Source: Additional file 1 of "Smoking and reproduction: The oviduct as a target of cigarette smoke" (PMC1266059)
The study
The authors review how the oviduct handles oocytes and embryos, and what is known about cigarette smoke and these functions. Much of the work uses explants of hamster infundibulum, the part of the oviduct nearest the ovary, kept in vitro and filmed by video microscopy. Its outer and inner surfaces carry cilia; its opening is called the ostium.

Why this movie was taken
It illustrates the basic preparation; no smoke treatment is mentioned. A hamster oocyte cumulus complex (an oocyte surrounded by cumulus cells and extracellular matrix), stained blue so it can be seen, is on the outer surface of an infundibulum. Colour video, with the picture filling only part of a dark frame; the first frame is striped and faint. Time between frames, playback speed, temperature and scale are not stated. Individual cilia may not be resolved.

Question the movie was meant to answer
How does the blue complex behave on the infundibular surface over time: does its position, shape or contact with the tissue change, and if so how?

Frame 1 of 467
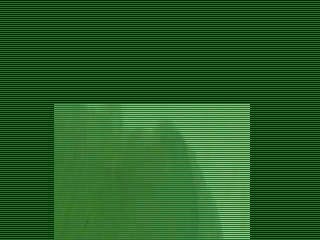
The infundibulum is the oviduct's receiving end, and its job is to collect the ovulated oocyte. In hamsters the oocyte arrives inside a mass of cumulus cells held in an elastic, hyaluronan-rich matrix. From other work, cilia on the outer epithelium beat toward the ostium, and their tips carry adhesive material that binds the complex's matrix. Pickup therefore depends on both beat and grip: without adhesion the cilia would mostly stir fluid past the complex, while excessive adhesion would hold it back. At the ostium, a complex wider than the opening has to be compacted or deformed to enter. The explant isolates this step from the ovary and from ovulation itself, so the preparation asks whether the epithelium can carry the stained complex, and whether the matrix stretches or holds its shape as it is pulled.

At this moment the infundibular wall fills much of the picture, its finely ridged surface probably reflecting mucosal folds, and it ends in a rounded margin against clear medium. A darker zone along that margin could be the stained complex or simply thicker, overlapping tissue; the striped frame does not let me separate them. Neither ciliary beating nor transport can be judged from one frame, so this is only a positional baseline.

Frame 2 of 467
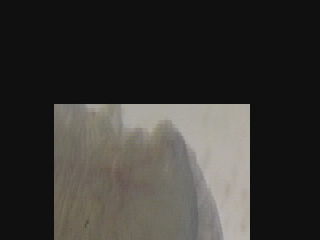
The infundibulum has not visibly moved or reshaped: its outline matches the first frame, and the large change in the picture is only the stripes clearing. The interval says nothing yet about ciliary transport.

The clearer view does refine the anatomy. The darker margin I could not interpret before now resolves into a dense, grey edge with a paler, translucent band outside it. This is most simply the infundibular wall curving or folding over itself, so that light crosses a thick layer at the dense edge and a thin one beyond it. A cumulus matrix lying along the wall could also look translucent, but there is no compact, distinctly stained mass that I can identify as the complex. The faint reddish patch within the wall is probably blood in small vessels. The notched upper border may be folded tissue, though it is too blocky to read as real contour.

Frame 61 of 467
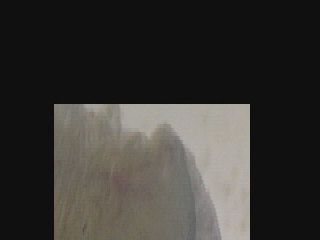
The infundibulum shifts slightly as one piece, and there is still no sign that it is carrying a complex. The peak of its wall, the reddish vessel patch and a small dark particle all move by a similar small amount in the same direction, away from the notched border, with most of the shift late in the interval. Active transport should instead make an object glide over the epithelium toward the ostium. The particle stays with the wall around it, so it is probably stuck or embedded rather than being swept along.

Faint spots in the clear background hold still, which suggests that the explant moved within the dish, although marks on the optics would look the same if the stage moved. The cause could be smooth-muscle contraction, slack in the way the explant is held, or the reaction force of its own beating cilia. The wall shows no clear local shortening or folding that would favour contraction. I still cannot identify the stained complex.

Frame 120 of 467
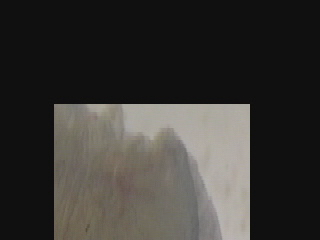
The infundibular wall is still shifting slowly, but different parts now move by different amounts. After little change at first, the wall edges toward the clear medium without reversing. The peak also sinks toward the tissue, while the dark particle and the vessel patch move mainly sideways. The dense edge advances farther than the outer margin, so the translucent band between them narrows slightly. My earlier "one piece" reading is therefore too simple for this interval.

Layers sliding or a fold rolling over could both do this, consistent with a curved, overlapping wall. Slow smooth-muscle shortening is now somewhat more plausible, but a passive tilt of the explant would look much the same, and the blocky border limits how far I trust the peak's change. The background spots still hold their place.

The particle keeps its place relative to nearby wall features, so I see no ciliary transport. The stained complex is still not identifiable, leaving its adhesion and shape untested.

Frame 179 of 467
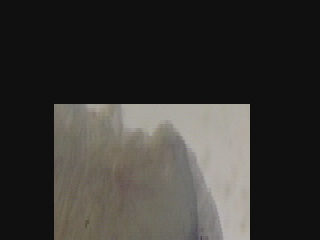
The infundibulum is probably now carrying the stained complex into view. Dark blue-violet material appears where the dense edge of the wall meets the translucent band, at the end farthest from the peak. It is faint at first, then becomes darker and reaches farther along the wall toward the peak.

The explant also moves: the peak rises, reversing its earlier sinking, and the particle shifts the same way. That drift could bring some material into view, but the particle is nearly still later on while the stained front keeps extending. This favours movement over the epithelium, as expected if beating cilia grip the matrix and pull it, though local rolling of the wall is not excluded. The front's blocky texture leaves its true shape and any stretching unreadable.

The complex was therefore probably outside the view earlier, so the lack of visible transport said little about the cilia. The peak's reversal fits swaying or weak muscle activity better than steady one-way drift.

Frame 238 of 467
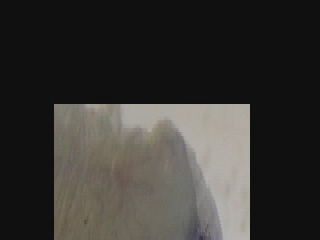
The infundibulum continues to bring the stained complex along its wall, and a broader part of it now seems to be entering view. The stained material builds up gradually, extending farther toward the peak and spreading to both sides of the dense edge, into the wall face and across much of the translucent band, with its darkest part still at the limit of view. A narrow leading part followed by a bulkier body would look like this, and could reflect cilia gripping and drawing out the elastic matrix, but blocky compression leaves its contour unreliable.

The peak and the embedded particle shift slightly the same way, so the explant contributes some motion. The stained front advances farther than they do, strengthening the case for ciliary transport over simple drift. The wall's outer margin barely changes, giving no sign of a strong contraction pushing the complex. Local rolling or dye spreading from the complex remains possible until its trailing edge appears.

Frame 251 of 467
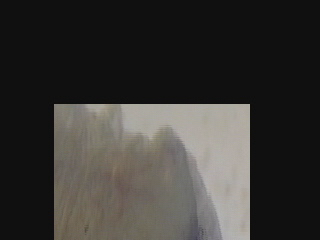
The infundibulum now makes its first fast swing, back toward the side where the complex is entering, and whether the complex gains ground is unclear. After a near standstill, the peak sinks within a few frames about as far as it had drifted in the whole early part of the movie. The notched border, vessel patch and embedded particle move almost the same distance, while the background spots stay put. The explant therefore moves nearly as one piece. A sudden smooth-muscle contraction out of view, or a tug or slip in its hold, could do this; the recoil of steadily beating cilia would not be expected to act so abruptly.

The darkest stain along the dense edge weakens and sinks with the wall, as if the complex were riding on it, while the fainter colour ahead of it hardly changes level. That halo could mean the complex holds back and so gains a little over the epithelium, but colour is too blurred to settle it. The stain on the translucent band also looks weaker, so its earlier spread was not necessarily the complex growing broader in view.

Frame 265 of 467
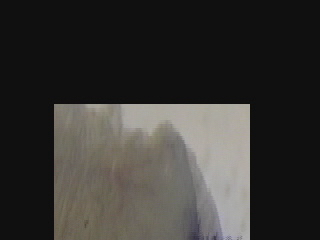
The infundibulum first sinks about as far again, then swings most of the way back, and the complex comes into view with it and beyond it. As the wall rises, the peak, vessel patch and embedded particle lift together, whereas the dark stain along the dense edge and on the adjoining wall face rises about half as far again. Part of that progress is therefore probably the complex moving over the epithelium, as cilia gripping its matrix would make it do. Because wall and complex now move the same way, recoil from ciliary pulling does not explain the sway. The quick sinking and slower recovery fit a muscle contraction and relaxation, though slack in the hold could also give way and spring back.

Late in the interval, patchy stain also reaches across the translucent band at the very limit of view. Isolated marks appear beyond the outer margin too, in clear medium, but they form a checkered row, already fading, rather than a body. They are more likely a video artefact than a cumulus mass standing proud of the wall. Matrix stretching cannot be judged.

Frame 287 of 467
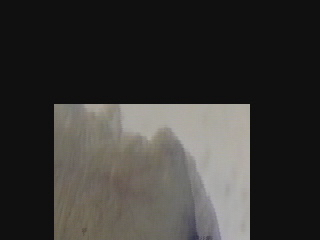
The infundibulum carries the complex forward and then back, and any ground the complex gains comes on the forward part. While the wall finishes its slow rise, the dense stain advances more than twice as far as the peak and darkens on both the wall face and the adjoining translucent band. That fits cilia drawing the matrix over the epithelium. The wall then sinks at increasing speed, with the vessel patch and embedded particle, and the dark front falls by about the same distance. The complex therefore rides the backswing, as expected if it is held to the wall, and ends only slightly ahead of where it began relative to the epithelium.

The marks beyond the outer margin vanish almost at once, before the wall sinks, which supports reading them as artefact. The darkest stain now ends sharply at the dense edge, on the wall-face side, with only patchier colour across the translucent band. The complex may be lying along that fold, which could overlap or confine it. Its full contour and any matrix stretching remain unseen.

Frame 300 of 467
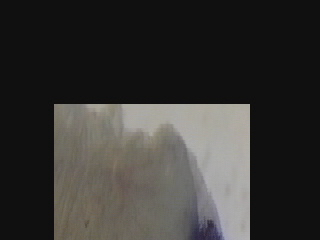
The infundibulum is now carrying a dense part of the stained complex into view, the clearest sign of transport so far. The wall first sinks a little further, then swings back: the peak and embedded particle rise together. As they rise, the dark material on the translucent band advances at least twice as far as the wall in the same direction, so explant sway explains only the smaller part of its progress. Cilia gripping the matrix and pulling it over the epithelium would account for the rest.

The patchy stain I noted on the band was probably the tip of this body, so the complex is not confined to the wall-face side of the fold as I suggested. It now spans the dense edge and most of the band, with fainter stain running ahead along the fold. That could be thinner matrix leading a core richer in cells, but the jagged, blocky front cannot show real strands or stretching, and the trailing edge remains out of view.

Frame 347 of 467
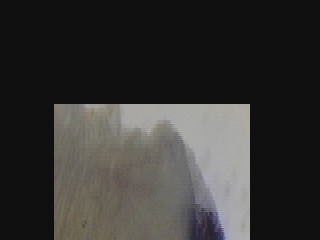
The infundibulum carries the complex quickly forward at first, then merely rocks it. Over the first dozen frames the dark front advances far more than the wall, which rises only a little. When the wall then sinks to below its starting level, the front barely retreats, so the complex adds ground over the epithelium. Passive sway should carry it back with the wall, so this stretch is good evidence for cilia gripping the matrix and working it along. In the two smaller swings that follow, however, the front sinks and rises with the wall, and on average the complex gains nothing more. The wall's upward peaks come about 25 to 30 frames apart, and that near-regular return makes weak muscle contractions somewhat more likely than slack in the hold.

The complex stays against the wall, filling the translucent band up to its outer margin. Its front is blunt while it advances and then becomes oblique, leading along the dense edge and lagging toward the outer margin. An elastic matrix pulled harder on one side, or slight rotation, could do this. The dense front has also nearly caught up with the faint stain along the fold, which weakens my idea of a thin strand leading the core; the faint stain may have been colour blur. The trailing edge is still out of view.

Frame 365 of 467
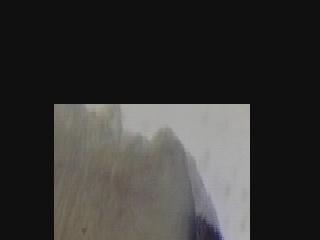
The complex gains a little ground over the infundibular wall and then loses it again. The peak, embedded particle and stained front first creep forward together, the front about twice as far as the wall. All then swing back at increasing speed late in the interval, and the front falls nearly half as far again as the wall. The cycle therefore yields no net gain, and the hold I saw on one earlier backswing is not repeated.

The complex still travels with the wall, which fits adhesion, but it slips or recoils when the wall moves fast. Ciliary tips may lose some of their grip on the matrix under a quick pull, or an elastic matrix stretched during the advance may spring back. Tilting of the explant could also make the wall beside the complex swing farther than the peak does.

The front keeps the oblique shape it already had, leading along the dense edge and lagging at the outer margin. Uneven pull on an elastic matrix, or slight rotation of the complex, would explain that, but blocky detail leaves real deformation uncertain.

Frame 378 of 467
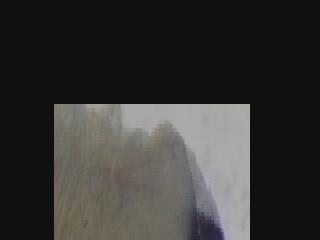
The infundibular wall now reverses its swing, but the complex gains no clear ground over the epithelium. After a brief further sinking and a near pause, the peak rises quickly and then slows, and the vessel patch and embedded particle rise with it. The stained front along the dense edge rises less than the wall, so relative to the epithelium it holds or slips back slightly. With transport stalled over two opposite swings, explant motion alone does not ratchet the complex forward. Adhesion that lets the matrix slip a little, or drag from the bulk still out of view, could explain the lag.

Toward the outer margin, the stain does rise roughly as far as the wall, so the front is less oblique than before. The earlier slant was therefore at least partly reversible, as expected if an elastic matrix lags and catches up, or if the complex rocks slightly. The complex remains against the wall, though the blocky front cannot show whether its matrix actually deforms.

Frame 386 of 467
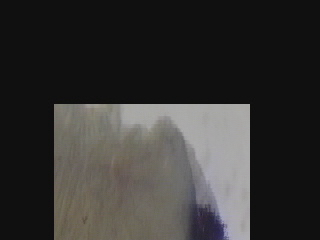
The complex probably gains ground over the infundibular epithelium again, ending the stall of the last two swings. The peak and embedded particle continue their rise by similar small amounts and then nearly stop, while the dense stained front advances nearly twice as far toward the peak. Explant sway therefore accounts for only about half of its progress. Cilia gripping the matrix and pulling it could supply the rest. Some of the gain may instead be an elastic matrix catching up after its earlier lag, so the stall need not have meant that propulsion stopped.

The front rises near both the dense edge and the outer margin, so the complex advances across most of the band rather than as a single narrow tongue. Late on, stain also reaches slightly past the outer margin, perhaps a bulkier part standing proud, but a similar fringe vanished before. The comb-like edge is probably a video artefact, not matrix strands.

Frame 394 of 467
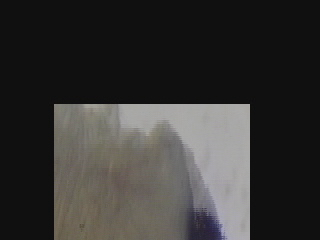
The infundibular wall swings back again, carrying the complex with it and giving no clear new transport. After near stillness, the peak, the vessel patch and the embedded particle sink quickly late in the interval while shifting away from the clear medium. The stained front drops about as far as the peak and somewhat less than the particle, so the ground it probably gained just before is mostly kept, though little or nothing is added. This fits ciliary tips holding the matrix firmly enough for the complex to ride the moving wall, with too little time for the beat to add visible progress.

The particle moves farther than the peak, so the explant probably tilts or pivots as it sways; a muscle contraction or slack in its hold could do this. The front keeps much the same slope and stays against the wall, so the complex shows no clear added lag or stretching. The toothed edge, now also on the wall itself, is a motion artefact.

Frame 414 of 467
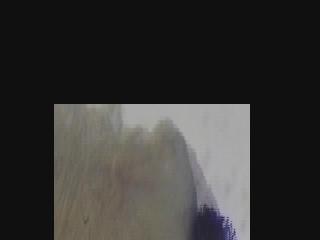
The infundibular wall now sways toward the clear medium and then swings up, and the complex rises with it, perhaps gaining a little ground. The wall shifts sideways and sinks slightly, pauses, then rises faster late in the interval. The stained front follows the same sequence. It ends up rising more than the peak but about as much as the embedded particle. Because the explant tilts, I cannot assign the extra rise over the peak to cilia, although adhesion fits the shared motion.

The clearer change is in the complex's visible bulk: dark stain now extends past the wall's outer margin, farther than the sideways sway alone would carry it. This fringe persists and grows, unlike the one that vanished earlier, so a thick cumulus mass standing proud of the epithelium is again likely. A wider part being drawn into view, or rotation of the complex, could expose it. The toothed edge is probably a video artefact, so matrix stretching remains untested.

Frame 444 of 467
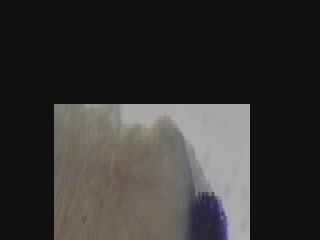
The infundibulum now clearly transports the complex toward its peak. The stained front gains roughly five times as much ground as the peak, while the embedded particle ends almost level with its start. Explant sway and tilt therefore explain little of this. After a brief joint rise, the wall sinks back while the front nearly holds its level. The wall then rises again and the front advances farther, continuing even as the wall slows. This fits cilia gripping the matrix and propelling it, with the earlier stalls being interruptions rather than lost propulsion.

The complex also shows a rounder front and a steeper outer side. That side draws in toward the wall by more than the wall itself shifts, so the wide flare I read as growing bulk did not last. The complex could be rotating, being pulled closer by adhesion, or compacting slightly; motion combing probably exaggerated the flare. With the trailing edge out of view, overall compaction or stretching remains untested.

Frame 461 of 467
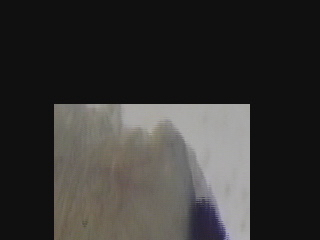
The infundibulum ends this interval in a fast backswing that carries the complex with it and costs it some of the ground just gained. The peak and the leading part of the stained front first rise by similar small amounts and then nearly stop. The wall then sinks quickly, taking the embedded particle with it. The front falls with them and clearly farther than the wall, so the complex slips back over the epithelium. The loss is small along the dense edge and larger toward the outer margin. Riding the moving wall fits ciliary tips gripping the matrix, while the extra fall suggests that the grip slips or an elastic matrix recoils under a fast pull, more so where the complex stands farther from the fold. Tilting of the explant could add to the difference.

The complex also loses its rounded, steep outer side, beginning gradually before the fast swing. Its edge now slopes along the wall, leaving a clear strip of translucent tissue outside it. The rounded shape I described last time was therefore transient. Rocking of the complex, or closer seating against the epithelium, could do this. True compaction cannot be claimed while the trailing edge stays out of view and motion artefact blurs the front.

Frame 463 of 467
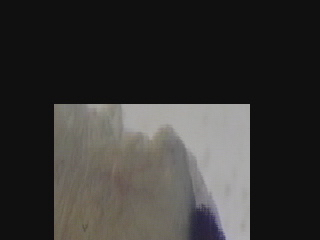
The infundibulum continues its backswing, carrying the complex with it, and the complex keeps losing some ground over the epithelium. The peak, notched border and vessel patch sink together while the background spots stay still, so this is again motion of the explant. The embedded particle sinks slightly less than the peak, consistent with the tilting seen before.

The stained front drops farther than the wall, least along the dense edge and most toward the outer margin. The difference over so short a step is close to the size of its toothed edge, but it continues the loss that began earlier in this swing, which favours real slip or elastic recoil of the matrix. Tilt of the wall beside the complex could also contribute. Riding through a swing this quick without clearly detaching still fits ciliary tips holding the matrix, although drag from the hidden bulk or simple seating in the fold could also play a part. The interval is probably too brief for ciliary beating to add visible progress.

The complex keeps its sloping outer side. The small stained fringe at the limit of view disappears as the combing lessens, so it was probably motion artefact rather than matrix standing proud of the wall.

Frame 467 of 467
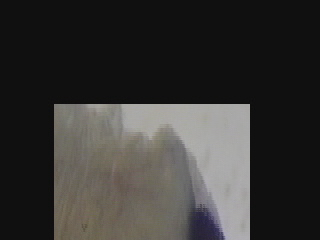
The infundibulum's backswing ends: the wall sinks slightly further, stops and begins to rise, while the complex stays in place against it with no measurable transport. The solid part of the stain settles a little farther back and does not clearly follow the wall's first small rise, but these differences are within the motion combing. Because the complex neither springs forward nor detaches as the wall settles, adhesion or passive seating in the fold remains possible; the interval is too short to test ciliary propulsion.

Across the movie, the complex entered from the end farthest from the peak and moved toward it in net terms, in bouts superimposed on repeated explant swings. The final backswing cost it much of its last advance: near the dense edge most of that gain was kept, but toward the outer margin little or none. Its advance beyond the wall's own motion is best explained by cilia pulling an adherent matrix, although cilia were never resolved, and the losses during fast swings suggest that this hold can slip or stretch. The front's shape changed reversibly, but lasting compaction and arrival at the ostium were not shown.

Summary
The infundibulum collects the oocyte cumulus complex. From other work, its cilia beat toward the ostium while their tips adhere to the cumulus matrix, so transport needs both beat and grip; in mice, stopping the cilia disrupts pickup whereas stopping oviductal muscle has no immediate effect on it (PMC13128679). Only frame numbers are available as times. Through frame 120 the explant drifts slightly, with no identifiable complex. Stained material first appears by frame 179 along the wall's dense edge, at the end farthest from the peak, and builds by 238. From about frame 249 the wall swings repeatedly, sinking fast in the larger swings and recovering more slowly. A dense body enters by 300 and advances well beyond the wall's own motion until about 311–320. It then mostly rocks with the wall, gaining and losing ground without clear net progress (347–394), before a clear advance over 414–444. A last fast backswing (457–465) carries wall and complex together, and the complex falls farther than the wall. At 467 the front sits near its 347 level in view although the wall has sunk, so a modest gain over the epithelium remains near the dense edge, but none toward the outer margin. Ciliary pulling on an adherent matrix explains the advances best, although cilia were never resolved.

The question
Partly answered. Position: the complex moves along the infundibular surface toward the peak, in net terms but unevenly, shown best at frames 179–238, 287–320 and 414–444, with losses during fast backswings (357–365, 457–465). Contact: it stays against the wall and rides its swings (287, 365, 394, 461–467) without visibly detaching, which fits adhesion with some slip or stretch but does not exclude passive seating in a fold. Shape: the leading front changes between blunt, oblique, rounded and sloping (307, 347, 444, 461), and at least some of these changes reverse; video artefacts blur its outline. The trailing edge never enters view, so overall stretching or compaction cannot be judged. Arrival at the ostium is not shown.

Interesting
1. The complex advances in bouts and gives back ground in fast swings. Changing ciliary grip, elastic lag of the matrix or obstruction by the fold could cause this; tilt of the wall beside the complex could exaggerate it. In the companion movie of the same study, the control complex also holds nearly still at first, then travels mostly one way and settles, while the smoke-exposed one shifts much less. Moderately sure of the pattern, unsure of the cause. Track complex and nearby wall landmarks at known frame rate while recording beat frequency and varying adhesion, for example with lectins or antibodies that block ciliary-tip binding.

2. The explant swings back and forth almost rhythmically: its upward peaks from about 245 onward are mostly 25–38 frames apart. Rhythm with fast sinking and slower recovery favours smooth-muscle contraction over slack in the hold, but does not prove it. In mice, complexes in the upper ampulla oscillate with muscle contractions (PMC13128679). Quite sure that the wall moves, since background spots stay still, though marks on the optics could also do so; unsure of the driver. Block contraction with a calcium-channel inhibitor, which in that mouse work spared ciliary beating, and compare tighter mounting.

3. The front's slope changes reversibly, perhaps through rocking or elastic shear between a gripped underside and a lagging bulk; in the last swing the outer side loses more ground than the part along the dense edge. Low confidence. Image the whole complex in side view with beads in its matrix, then repeat after mild hyaluronidase.

